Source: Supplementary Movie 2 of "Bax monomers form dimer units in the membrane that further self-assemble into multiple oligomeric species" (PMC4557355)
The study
The authors use purified proteins and lipid membranes, without cells, to ask how many Bax molecules sit together in a membrane and how the regulators cBid and Bcl-xL affect this.

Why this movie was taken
Bax was incubated with large unilamellar vesicles, and the vesicles were then made into a flat supported bilayer on glass so that single particles could be imaged. As listed, filming starts a few seconds after calcium chloride is added and covers 1 min. Green is BaxG, full-length human Bax carrying a green dye (Alexa488 or Atto488); the lipid is not visible in this file. One panel, 256 by 256 pixels, with no printed clock or scale bar; the scale is not known here.

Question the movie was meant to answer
How do the number, position and brightness of the labelled spots behave over time?

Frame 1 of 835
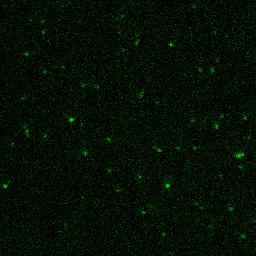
Bax is a cell-death protein that normally stays folded and mostly soluble in the cytosol. In cells, activators such as cBid drive it into the mitochondrial outer membrane, where Bax molecules dimerise, assemble into larger oligomers and open pores that release cytochrome c; Bcl-xL restrains this. Here purified, dye-labelled Bax has been incubated with vesicles, which adhere, rupture and spread on glass into a supported bilayer. Calcium probably helps by bridging negatively charged lipids to the glass and to neighbouring membranes. The experiment asks whether Bax units stay separate, move, gather or vanish, and how many molecules each contains.

Bax is already present as a few dozen separate particles, spaced widely enough that most can be followed individually. Their brightness varies severalfold: many barely exceed the noise, while a few are intense, which fits units with different numbers of labelled Bax. Unequal labelling, focus and already bleached dyes could also contribute, so brightness is not yet a molecule count. One broad, elongated signal near the edge could be neighbouring particles, a moving one, or Bax on an unruptured vesicle. With the lipid invisible, one frame cannot separate Bax in flat bilayer from Bax on intact vesicles, or reveal mobility.

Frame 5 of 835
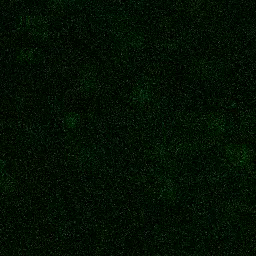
The Bax particles have most likely not left the membrane or lost their dye; the sharp spots vanish together because the membrane plane has slipped out of focus. In the current frame, broad, dim haloes remain centred where the brightest Bax particles were, including the intense one left of centre and the elongated one near the edge. Bleaching should remove dyes one by one at different moments, and dissociation would leave no haloes in place, so neither readily explains a field-wide change completed within one frame.

Before this loss, most recognisable Bax particles kept their positions. This argues against fast diffusion for these units over this short time, though it cannot show whether they sit in flat bilayer or on adhered vesicles. The elongated signal also stayed put as a lobed patch, making a moving particle less likely than close neighbours or a vesicle. A few faint spots came and went, which could be blinking, brief Bax visits or noise. Dimming here says nothing about Bax copy number.

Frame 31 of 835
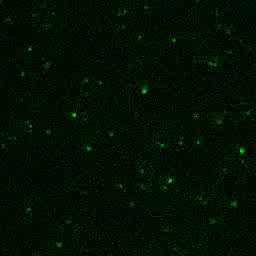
The Bax units were still in the membrane and still fluorescent, so the loss of focus proposed earlier is now well supported. As the membrane plane returned, particles reappeared where the haloes had been; they vanished together once more and came back again by the current frame. Dissociation or bleaching would not restore this same pattern.

Through these gaps, the recognisable Bax particles keep their spacing apart from a small shared shift, probably drift. They do not visibly exchange places, merge or gather, so these units behave as nearly immobile over this interval. Contact with glass, large assemblies or residence on adhered vesicles could each hold them; the unlabelled lipid leaves this open.

Individual Bax units nevertheless change unequally: one near the centre and one near the edge brighten, while others dim in place. Dye blinking, partial bleaching or uneven focus explains this more simply than Bax subunits joining or leaving within such a short time.

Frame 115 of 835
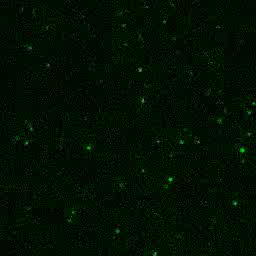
Individual Bax units are now losing their signal one at a time, probably because their dyes bleach or enter a dark state, while other units stay lit and in place. The intense particle near the centre is lost first, fading unevenly and flickering weakly for a while. The one left of it follows differently, dropping from full brightness to background within two frames. An all-or-none loss fits one dominant dye or the departure of the whole unit, with or without its vesicle, better than many dyes bleaching one by one. Several bright neighbours, including the one near the edge, keep their positions, so a focus slip cannot explain these losses. A brief field-wide dimming at frames 109 to 111, recovered by now, is such a slip and says nothing about Bax.

Signal also appears: one particle low in the field turns up partway through and remains, and others near the edge appear late. Bleaching cannot produce these gains; newly landed Bax-bearing vesicles or dyes recovering from dark states could. Some spots shine only briefly, and three neighbours in a row brighten unequally without moving, which favours blinking there. The persistent units still do not merge or visibly diffuse.

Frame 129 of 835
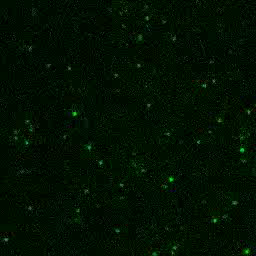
The visible Bax population is growing as well as turning over: detectable units rise from about 40 to more than 50 within about ten frames. Units already lit keep the same width, so sharper focus does not explain the gain. In the companion lipid movie, which loses focus at similar moments and is probably the same run, vesicles pile onto the glass over these frames, so Bax arriving on vesicles could supply much of it.

Near the centre, one particle is gone within a few frames. Left of centre two others appear in turn, the later one already among the brightest, and another lights up in the lower corner; all three persist and stay put. The brightest shines exactly where an intense unit went dark about 60 frames (roughly 4 s) earlier, so dyes leaving a dark state in Bax that never left would explain it simply. The other two show no signal at their sites in the frames just before, so arrival is at least as likely there.

No visible neighbours move together to form these units, so growth by merging is unlikely. Single-frame flashes elsewhere fit blinking or brief contacts. The persistent units still show no clear diffusion.

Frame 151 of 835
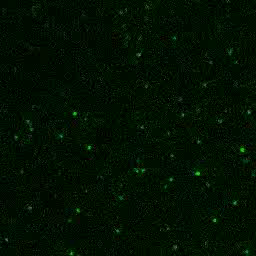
Bax signals keep turning over at fixed sites, and one unit now loses only part of its light. The bright particle right of and below centre stays strong for most of the interval, then drops late to about half its brightness in the same place. Nearby units hold their brightness, so focus is an unlikely cause. A half-bright remainder suggests that more than one dye was active there, as expected if two or more labelled Bax molecules share the unit, though partial blinking or a shifting vesicle could mimic this.

Next to it, another Bax particle lights up early and persists. It appears well before its neighbour fades and nothing travels between them, so a transfer of Bax is unlikely. Two other units, one left of centre and one right of it, appear midway and are already dimming, which fits short-lived dye emission or brief binding. The longest-lasting bright units still neither diffuse nor merge.

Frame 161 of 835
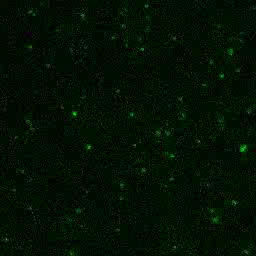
Bax signals keep switching on and off at fixed sites, and this time a bright unit loses nearly all its light. The intense particle right of and below centre falls within two frames to a trace about a sixth as bright, and that is almost gone by the end, while equally bright units left of centre and near the edge stay lit. Bleaching or a dark state of one dominant dye could do this, as could Bax or its vesicle detaching; the faint remainder at the same place leans slightly toward Bax still being there. So brightness alone still cannot give a copy number.

New signals partly replace the losses: one in the upper right appears early and persists, and another near the centre appears later. Lower right, a second Bax particle lights up beside a persistent one. The two stay separate and then dim, so they show close spacing, not assembly. A unit in the lower left dims and partly recovers at the same site, which favours blinking over departure and rebinding. The steadiest units still neither diffuse nor merge.

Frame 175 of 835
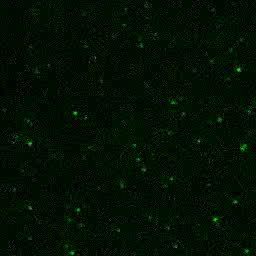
Bax units continue to switch on and off at fixed sites, and some sites now show changes in emission rather than simple arrival or loss. A dim Bax unit at the upper right brightens severalfold midway, in place, and remains among the brightest. Of the lower-right pair seen dimming earlier, one recovers quickly and stays bright while its neighbour fades. Dyes leaving dark states explain both gains well, though more Bax binding at an occupied site could also explain the first.

Other units lose signal separately: one near the bright upper-right site goes out before that site brightens, so the timing gives no sign of a direct transfer. Left of centre, a second spot lights up beside a long-lived unit and is soon gone; the long-lived unit then fades too. Right of centre, several close sites light up in turn, which could be blinking or a short hop too quick to follow. Units that stay lit, left of centre and near the right edge, hold their positions, with no sustained diffusion or merging.

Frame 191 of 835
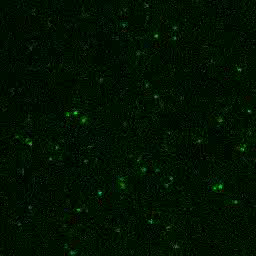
Two bright Bax units now lose light without shifting, and both still show some signal afterwards. The intense one at the lower right goes dark, returns at about half strength at exactly the same site, then disappears; the one at the upper right drops midway to roughly half its brightness and stays there. Recovery in place supports dye blinking over departure and rebinding, and the half-bright remainder suggests more than one active dye, though neither gives a copy number.

Brief clusters are the new feature. Three spots light together beside the long-lived unit near the right edge, and only the nearest stays lit for a while. Later a bright spot appears farther down, followed by a close pair a short distance away, while two neighbours flank the steady unit left of centre. These could be separate dyes blinking or Bax binding briefly, but a mobile Bax unit or vesicle hopping between sites is also possible. So earlier evidence for immobility applies only to long-lived units, which still do not merge.

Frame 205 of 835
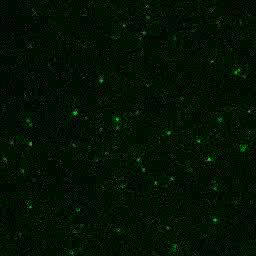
Bax sites gain signal in two ways: some that were already faintly lit brighten, which points to changing dye emission, while others light up with no visible precursor. The unit just right of centre brightens early from a weak spot, dims late and then partly recovers, all at one place. The one near the upper right dims and returns too, and a faint spot above and left of centre becomes bright late and stays so. Dyes leaving and entering dark states would do this. By contrast, two close units just left of centre appear late where nothing was seen, one of them among the brightest, and stay separate; arriving Bax or Bax that had been dark would fit equally. Farther right, another unit becomes bright at the very end from a weak signal.

The recent clusters break up without travelling. Left of centre both flanking spots fade while the steady unit stays lit, and the lower-right pair loses its brighter member, leaving a faint signal at the other. That weakens the hopping idea for these sites. The upper-right unit ends slightly displaced and lobed, perhaps from a second dye lighting beside it or a small movement. The steady units still show no merging.

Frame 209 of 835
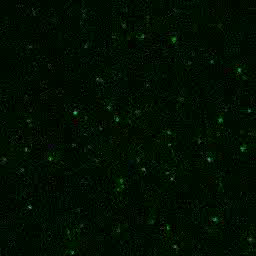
Several Bax units change emission within a few frames while staying at their sites, and the clearest case is a complete off-and-on cycle. The bright lower-right unit is lost and then shines again at the same place. Unbinding followed by rebinding at exactly that site is unlikely, so dyes entering and leaving a dark state explain it better; its loss did not mean Bax had left.

The recently lit Bax unit just left of centre has a close neighbour that brightens briefly and goes dark, again without merging, while the long-lived unit farther left stays steady. The upper-right unit, lobed before, dims and recovers as one compact spot, which fits two nearby emitters better than movement. The site above and left of centre has dimmed, so its earlier gain did not last. In the upper part, one spot flashes and is gone as another brightens, but the second site was already faintly lit, arguing against a hop.

New signals in the lower half could be blinking or arriving Bax.

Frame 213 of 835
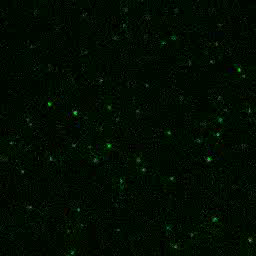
Bax units keep changing emission at fixed sites, and the lower-right unit repeats its off-and-on cycle: it goes dark midway and returns at the same place. A second return there strengthens dye blinking over Bax unbinding and rebinding.

A new Bax signal beside the long-lived unit left of centre appears moderately bright, then intensifies without shifting. More than one dye becoming active could explain this, as could an arriving Bax unit or vesicle settling into focus. Its steady neighbour does not dim, so that unit gives no sign of having supplied the Bax.

Nearer the centre, one Bax unit drops to a faint remainder just as another lights up below it. A hop is possible, but the weak signal left behind and the wide gap favour independent dye changes. The upper unit and one near the right edge also fade late, while a site at far left brightens only briefly. With steady units in place throughout, there is still no visible merging or sustained diffusion.

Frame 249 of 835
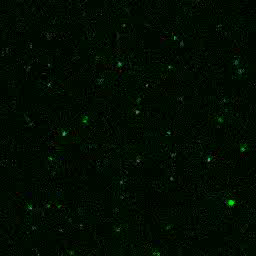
The strongest Bax signal of this interval comes at the very end: low on the right, a compact unit lights up where only a very faint spot was visible before, and it gives roughly three times the light of its bright neighbours. One dye leaving a dark state would hardly do this, so a heavily labelled Bax assembly or a vesicle carrying many Bax molecules may have landed; several dyes becoming active together in Bax already at that place is the alternative the faint precursor allows. No set of neighbours gathers there. Whether it stays will test this.

The long-lived Bax unit left of centre becomes lobed, fades and is gone, while another lights up below it and persists. A hop cannot be excluded, though the gap and lack of intermediate positions favour independent changes. Right of centre, one unit dims and recovers in place, as blinking would. The long-lived unit near the right edge does the same: nearly dark at the start, it shines again at its old site within a few frames and stays put, so persistent units still neither diffuse nor merge.

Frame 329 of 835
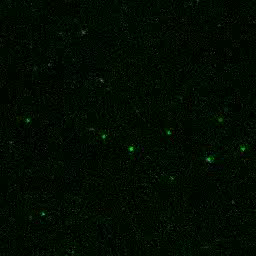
The very bright Bax signal low on the right does not stay: it is dark again by frame 253, a few tenths of a second after it appeared. A brief contact by a Bax-rich assembly or vesicle would fit, as would a short burst from several dyes in Bax already there.

Across the membrane, visible Bax units thin out from a few dozen to between ten and twenty, mostly through loss of faint ones and mainly after about frame 270. Bleaching now probably outpaces recovery and new arrivals, though some Bax could be leaving. Sharp survivors near the right edge and right of centre, one of them brighter than before, argue against simple defocus and show that these units remain fixed.

In the lower left, neighbouring Bax sites take turns being lit without merging, as blinking would produce. Left of centre, a bright unit appears late for only a few frames; two separate units are then lit on its centre-facing side. The brighter of these had been faintly lit for some 40 frames beforehand and brightens while the first unit is still lit, so it is probably not Bax dispersed from it. The dimmer one has no such precursor and could be an independent arrival or blink.

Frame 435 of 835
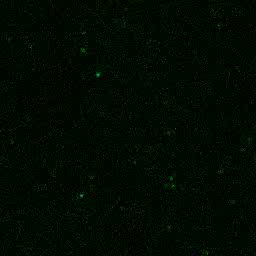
The visible Bax population keeps shrinking, most likely because dyes are bleaching one unit at a time rather than because Bax is gathering. Of the bright units present at the start, the one left of centre goes first, then the intense one near the centre. The unit right of centre fades to a faint remainder, and the far-left unit is lost later. Such staggered losses, with other spots still sharp, argue against defocus, although detachment of some Bax remains possible.

The best test of assembly is a tight group of three Bax signals right of and below centre. Its members keep their spacing and never fuse, and the lower ones dim and return in place, as blinking would produce. All three end weak, so closeness has not led to visible merging.

Some signal is still being renewed: a lower-left site brightens, dims, then brightens again at the same spot, and an upper site lights late and stays. Dark-state recovery explains the first well; the second could also be newly arrived Bax.

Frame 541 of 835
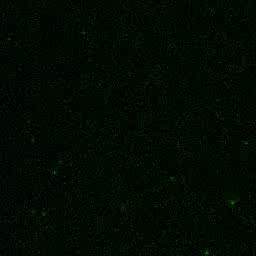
The Bax units still visible keep losing their light separately, most simply by bleaching, and no stronger unit forms from them. The pair above and left of centre and the bright lower-left unit go dark early, while the tight group of three stays partly lit. That group then gives the clearest test: its left member is lost, the lower right one goes dark later, and the upper one remains faintly at its original place without absorbing its neighbours. Detachment could account for some losses, but fusion of the group looks unlikely.

A few Bax sites still regain emission. The unit low on the right that is now among the brightest lies where a faint signal was present earlier, favouring dark-state recovery over new arrival. Signals right of centre and lower left have no such clear precursor, so arriving Bax remains possible. The upper-left site stays put through several views before fading, and the unit at the bottom edge remains fixed throughout. These survivors represent only fluorescent Bax; bleached Bax may remain unseen in the membrane.

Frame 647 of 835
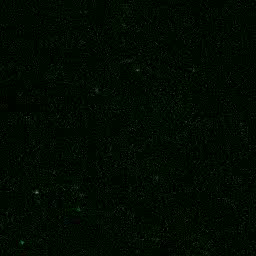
The visible Bax population is now being renewed about as fast as it fades, so the earlier shrinkage has largely stopped: most bright units from the previous view are dark, yet about the same handful is lit. The low-right unit goes out early, and the last member of the tight trio follows.

One lower-left Bax unit gives the clearest cycle: bright, then gradually weak, then bright again without shifting. Another, above and left of centre, goes from moderate to faint to brighter and faint again. Changing dye emission explains both better than repeated Bax unbinding and rebinding.

In the upper right, a very intense unit appears midway, drops within two frames to about a sixth of its peak and leaves a weak, flickering signal at the same place. The drop is too fast to show dyes bleaching one by one: a Bax-rich vesicle touching down and leaving some Bax would fit, as would several dyes briefly active in Bax already there; no particles are seen converging. The three or so persistent lower-left neighbours stay separate. Late new signals could be blinking or arriving Bax.

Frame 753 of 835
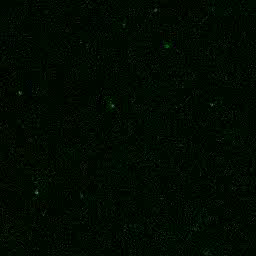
The Bax population is still flickering at fixed sites rather than assembling, and the lower-left unit shows this over the longest stretch. It roughly doubles in brightness early, then flickers, with short dark gaps, and is still among the brightest units now, at about half its peak, without shifting. More active dyes in a unit already there would explain the rise, and dyes entering and leaving dark states the flicker. Added Bax remains possible, but no neighbour is seen moving in.

Other units come and go independently. One left of centre stays lit for several views, then is lost as another appears closer to the centre. Their wide separation and the absence of intermediate positions argue against a hop, and the second site had been faintly lit earlier. Near the right edge, a bright unit fades while a neighbour lights up, but both are briefly visible together, so this looks like separate emitters.

A far-left site lights up just before the end where no Bax signal was seen at any earlier time, and the bright upper-right unit also appears only at the end. Either could be fresh Bax or Bax that had been dark. With the visible count still a handful, losses and gains remain roughly balanced, and no visible merging occurs.

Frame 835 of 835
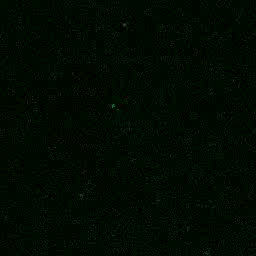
The visible Bax population ends as a few units flickering at fixed sites, with no sign of assembly. The unit left of centre goes dark, returns at the same place, weakens and brightens again by the last frame; dyes entering and leaving dark states explain this better than repeated Bax unbinding and rebinding. The bright upper-right unit is soon lost, so if it was fresh Bax, its visible stay was brief.

The long-lived lower-left unit fades out, while its dimmer neighbour persists weakly. In the upper left, one site brightens, a second lights beside it, and both are dark by the end without fusing into a brighter unit.

With only about four signals left, losses again slightly exceed gains. Over the movie, Bax spots fall from a few dozen to a handful, probably mainly by bleaching, though some detachment is possible. Persistent units stay in place and none visibly merge, but dark Bax, and how many molecules each unit holds, remain unseen.

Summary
Bax is a cell-death protein that in cells enters the mitochondrial outer membrane, oligomerises and opens pores. Here purified, labelled Bax sits in or on a supported membrane as separate units. If the file covers 1 min, it runs at about 14 frames per second. A few dozen Bax units of unequal brightness are present at frame 1. They vanish and return together twice before frame 31 (about 2 s) and dim briefly at 109 to 111, as focus slips would produce. Visible units then increase, from roughly 35 to 40 before frame 115 to 50 to 57 between 121 and 205 (about 9 to 15 s). The lipid in the companion movie accumulates on the glass and then spreads over the same period, so arriving Bax-bearing vesicles probably contribute. Individual sites switch on and off throughout. Visible units fall to between ten and twenty by 329 (about 24 s), a handful to ten at 435 (about 31 s) and three or four faint ones at the end, probably mainly by bleaching. No persistent unit visibly merges.

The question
The movie answers this partly. Number: visible Bax first rises by about 40% (115 to 129), holds to about 205, then falls, with roughly balanced losses and gains between 541 and 753. Position: persistent units stay within a small shared drift, and the close trio never fuses (435 to 541). Brightness: units differ severalfold. Some go dark or light up within two frames, and a few drop to about half (151, 191), so several dyes may share a unit, but clean steps are too few for a Bax copy number. The identity is now clearer: this file has the same frame count and size as lipid Movie 1 and loses focus at similar moments, whereas Movie 3 is a shorter, smaller film, so this is Movie 2. The spots in the two channels could not be overlaid, so which Bax units sit on vesicles is unknown. With no cBid or Bcl-xL comparison, their effects are untested.

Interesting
1. Bax signals reuse old sites in mid-movie but much less later. Of sites lit between 251 and 329, about 63% had been lit earlier, against 15% for random places; after 435 it is 36% against 20%. Dark-state recovery at old sites is likely in mid-movie (moderate confidence), but many late signals come from places with no earlier visible Bax, so fresh arrivals or long-dark Bax matter. Washing out free Bax, or pausing illumination, would separate them.

2. Exceptionally bright Bax signals last only a few frames, low on the right at 249 to 251 and at the upper right near 593. The first gives about three times the light of its bright neighbours, with a faint signal nearby beforehand. They could be Bax-rich assemblies or vesicles touching the membrane, or several dyes active together (low confidence). Lipid and Bax imaged in register, and faster, would catch arrival.

3. Persistent Bax units do not visibly diffuse, even one lit from before the lipid spreads until after 541. Glass contact, unruptured vesicles or large assemblies could hold them (high confidence that they are fixed, low in the cause). In other supported bilayers, Bax occurs both as stationary particles and as a loosely bound form moving too fast for camera tracking (PMC8348223), so mobile Bax could be missed here. Lipid photobleaching recovery and a polymer-cushioned bilayer would test the anchoring; comparing spacing with random placement would test whether the trio is a real cluster.

